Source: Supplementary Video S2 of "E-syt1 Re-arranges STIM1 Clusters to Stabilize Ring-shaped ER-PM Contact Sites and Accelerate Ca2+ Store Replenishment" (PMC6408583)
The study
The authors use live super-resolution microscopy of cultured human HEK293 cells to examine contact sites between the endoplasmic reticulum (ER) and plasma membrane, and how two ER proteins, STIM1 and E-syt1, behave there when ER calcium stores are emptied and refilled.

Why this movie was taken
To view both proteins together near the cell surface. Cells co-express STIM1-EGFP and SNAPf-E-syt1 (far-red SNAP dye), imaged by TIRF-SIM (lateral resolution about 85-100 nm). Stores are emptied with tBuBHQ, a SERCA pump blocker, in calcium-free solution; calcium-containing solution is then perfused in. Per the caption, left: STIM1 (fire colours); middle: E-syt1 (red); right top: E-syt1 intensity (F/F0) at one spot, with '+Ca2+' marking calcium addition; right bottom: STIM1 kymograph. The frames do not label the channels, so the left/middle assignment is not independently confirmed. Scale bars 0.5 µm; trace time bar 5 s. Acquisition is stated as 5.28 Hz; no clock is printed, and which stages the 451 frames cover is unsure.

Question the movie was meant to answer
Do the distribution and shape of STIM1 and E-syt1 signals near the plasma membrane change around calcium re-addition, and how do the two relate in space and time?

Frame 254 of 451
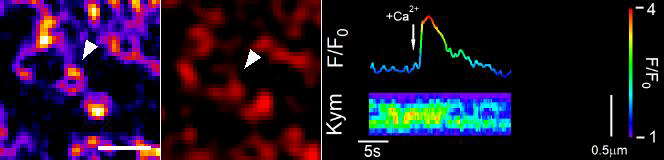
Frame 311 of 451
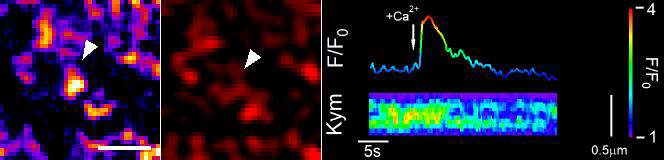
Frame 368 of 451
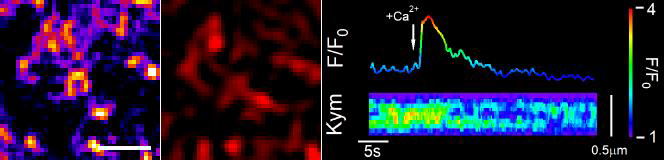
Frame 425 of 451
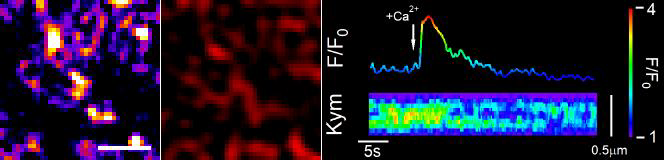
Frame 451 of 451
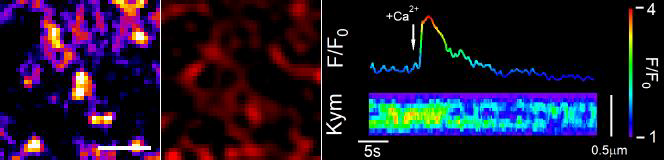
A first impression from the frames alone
STIM1 clusters keep opening into rings and closing again long after the E-syt1 pulse has gone. Frames: before calcium both clusters change shape but hold no closed ring. After calcium, the marked cluster is a C, arch or ring in frames 245, 258, 322, 348 and 361. In between it is compact, for example in frames 271-311 and 438. The neighbour is a cup at 309-322 and a ring at 373. The E-syt1 trace is back near baseline by about frame 254. Knowledge: calcium-bound E-syt1 tethers membranes and transfers lipid. Inference: a brief calcium/E-syt1 pulse may switch a contact from stably compact to reversibly ringed. Possible causes are altered local lipid, a remodelled cisterna or a fenestration that opens and closes. Lasting crowding by E-syt1 would not explain it. The alternating states matter because the expected picture is a single compact-to-ring step.

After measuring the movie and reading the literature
Two STIM1 clusters open and close after calcium
In one cell, two of four scoreable STIM1 contacts that were filled spots before calcium and during the E-syt1 surge later varied between filled spot, arc and hollow ring once E-syt1 had fallen back to its starting level; what causes this is untested.

The key controls do not exist here: no movie without calcium addition, none lacking E-syt1, no axial channel. Cause is therefore untested, and the count is two of four scoreable contacts in one cell.

When calcium enters a store-depleted cell, E-syt1 gathers at ER-plasma membrane contacts and, the paper says, STIM1 puncta become rings around it. The first reader saw two STIM1 clusters open and close afterwards. The pixels agree for those two. Neither is a closed ring in 137 pre-calcium frames or in frames 139-210, when E-syt1 is high. Later, each is a closed ring in 10-23% of frames and an arc in up to half. Block averages go filled, ring, filled at one and ring, filled, ring at the other. E-syt1 is then at baseline or lower, not absent.

Noise is the main worry. Frames behave like six-frame rolling averages and noise nearly doubles. Filled spots with that noise give too few rings at the marked contact, and its filled and ring blocks do not reproduce each other with noise. Because those blocks were chosen by eye, I ran an order-permutation test that corrects for choice. With four-window runs the marked contact passes (p=0.014 and 0.0025 from frame 254); with three-window runs its closed score does not (p=0.097). The neighbour passes on closed score with four windows (0.005) but not otherwise (0.08-0.17). Its switching is tentative.

Two further contacts speak against a general rule: one never rings after calcium, and one is ring-like already during the E-syt1 pulse. The delay behind E-syt1 is thus 2 of 4. In other movies rings follow calcium in 3 of 3. The KDEL ring outlasts its E-syt1 pulse but stays continuously open for 21 frames; only the Sec61b movie hints at reopening, without a noise test. The second STIM1 movie stays filled through depletion and hollows after calcium, which argues against elapsed time alone.

The best reading is a ring- or crescent-shaped contact whose centre fluctuates or tilts in the evanescent field. A persistent cup seen through rising noise is the strongest rival. Ring score falls as E-syt1 rises, which is awkward for simple crowding, but does not exclude it. Lipid change and fenestration are guesses.

The paper reports the rings but, in the text read and in Figs 3-5 and S1-S4, S6, S7, not reversibility or lag. Short-lived ER holes are known from live STED, so this is at most a new case of a known behaviour.

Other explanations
1. Stable ring or cup seen through rising noise (about 28%). Noise sd at mid intensity rises from about 30 to 50-60. Explains most 1-3 frame switches and possibly much of the neighbour's late behaviour; does not explain the marked contact's sustained blocks.
2. Rings purely from SIM noise or reconstruction (about 7%). Against: ring-like loops in the rest of the field rise from 0.3 to 2.2 per frame at calcium, before noise rises, but this includes ER mesh; the later rise to 4.7-5.4 coincides with noise.
3. Tilt, rotation or axial movement of a crescent in the TIRF field: inside the best reading and not separable without an axial channel. The neighbour is mostly an upward-open cup, which favours it.
4. E-syt1 crowding out the centre. Against: ring score correlates negatively with E-syt1 (-0.22, -0.37) and neither contact closes in 139-210. For: contact (13,32) is ring-like during the pulse, the S3 and S4 rings appear with the pulse, and E-syt1 is at baseline, not absent. Not ruled out.
5. Global focus or reconstruction change. Against: zero-lag correlation of closed scores between contacts is 0.13 (arc 0.20).
6. Display saturation filling the hole: minor, 1.5 saturated pixels per frame in the marked compact block, 0 in its ring block.

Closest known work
Nearest: PMC6408583 (source, opened): same rings and trigger, presented as a one-way stabilising step around E-syt1. Left as new: the rings at 2 of 4 contacts re-close and appear after the E-syt1 peak.
PMC6314542 (Schroeder 2019, opened at selected passages): live STED, ER sheet nanoholes; about half of 24 tracked holes in 1 cell appeared and/or disappeared. Same: small ER holes that come and go. Differs: COS-7 sheets, KDEL, no STIM1, E-syt1 or calcium trigger.
PMC8995094 (Henry 2022, opened at selected passages): EM in HEK-293T; native cortical ER stays elongated during later calcium elevations; describes a super-resolution study of E-Syt1-stabilised ring contacts. Differs: fixed cells, no ring dynamics in passages read.
PMC6658532 (septins and STIM1-ORAI1, opened at selected passages): junctions are not static; no post-calcium STIM1 rings in passages read.
PMC7468131 (E-Syt and STIM1 in T cells): search listing only, not opened.

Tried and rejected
Late average as a stable-ring template blurs to a compact shape, so it is a weak null; replaced by block templates and a selection-corrected order test. Hand-picked block p values (0.004, 0.023) are optimistic and no longer used as the main test. Synchrony as a global artefact: weak. Splices or repeated frames: none found. Automatic reading of the trace edge for the time base failed. Short ring runs rejected because of rolling averaging. Field-wide ring count kept only as a timing check. Punctum (14,22) discarded as arrowhead.

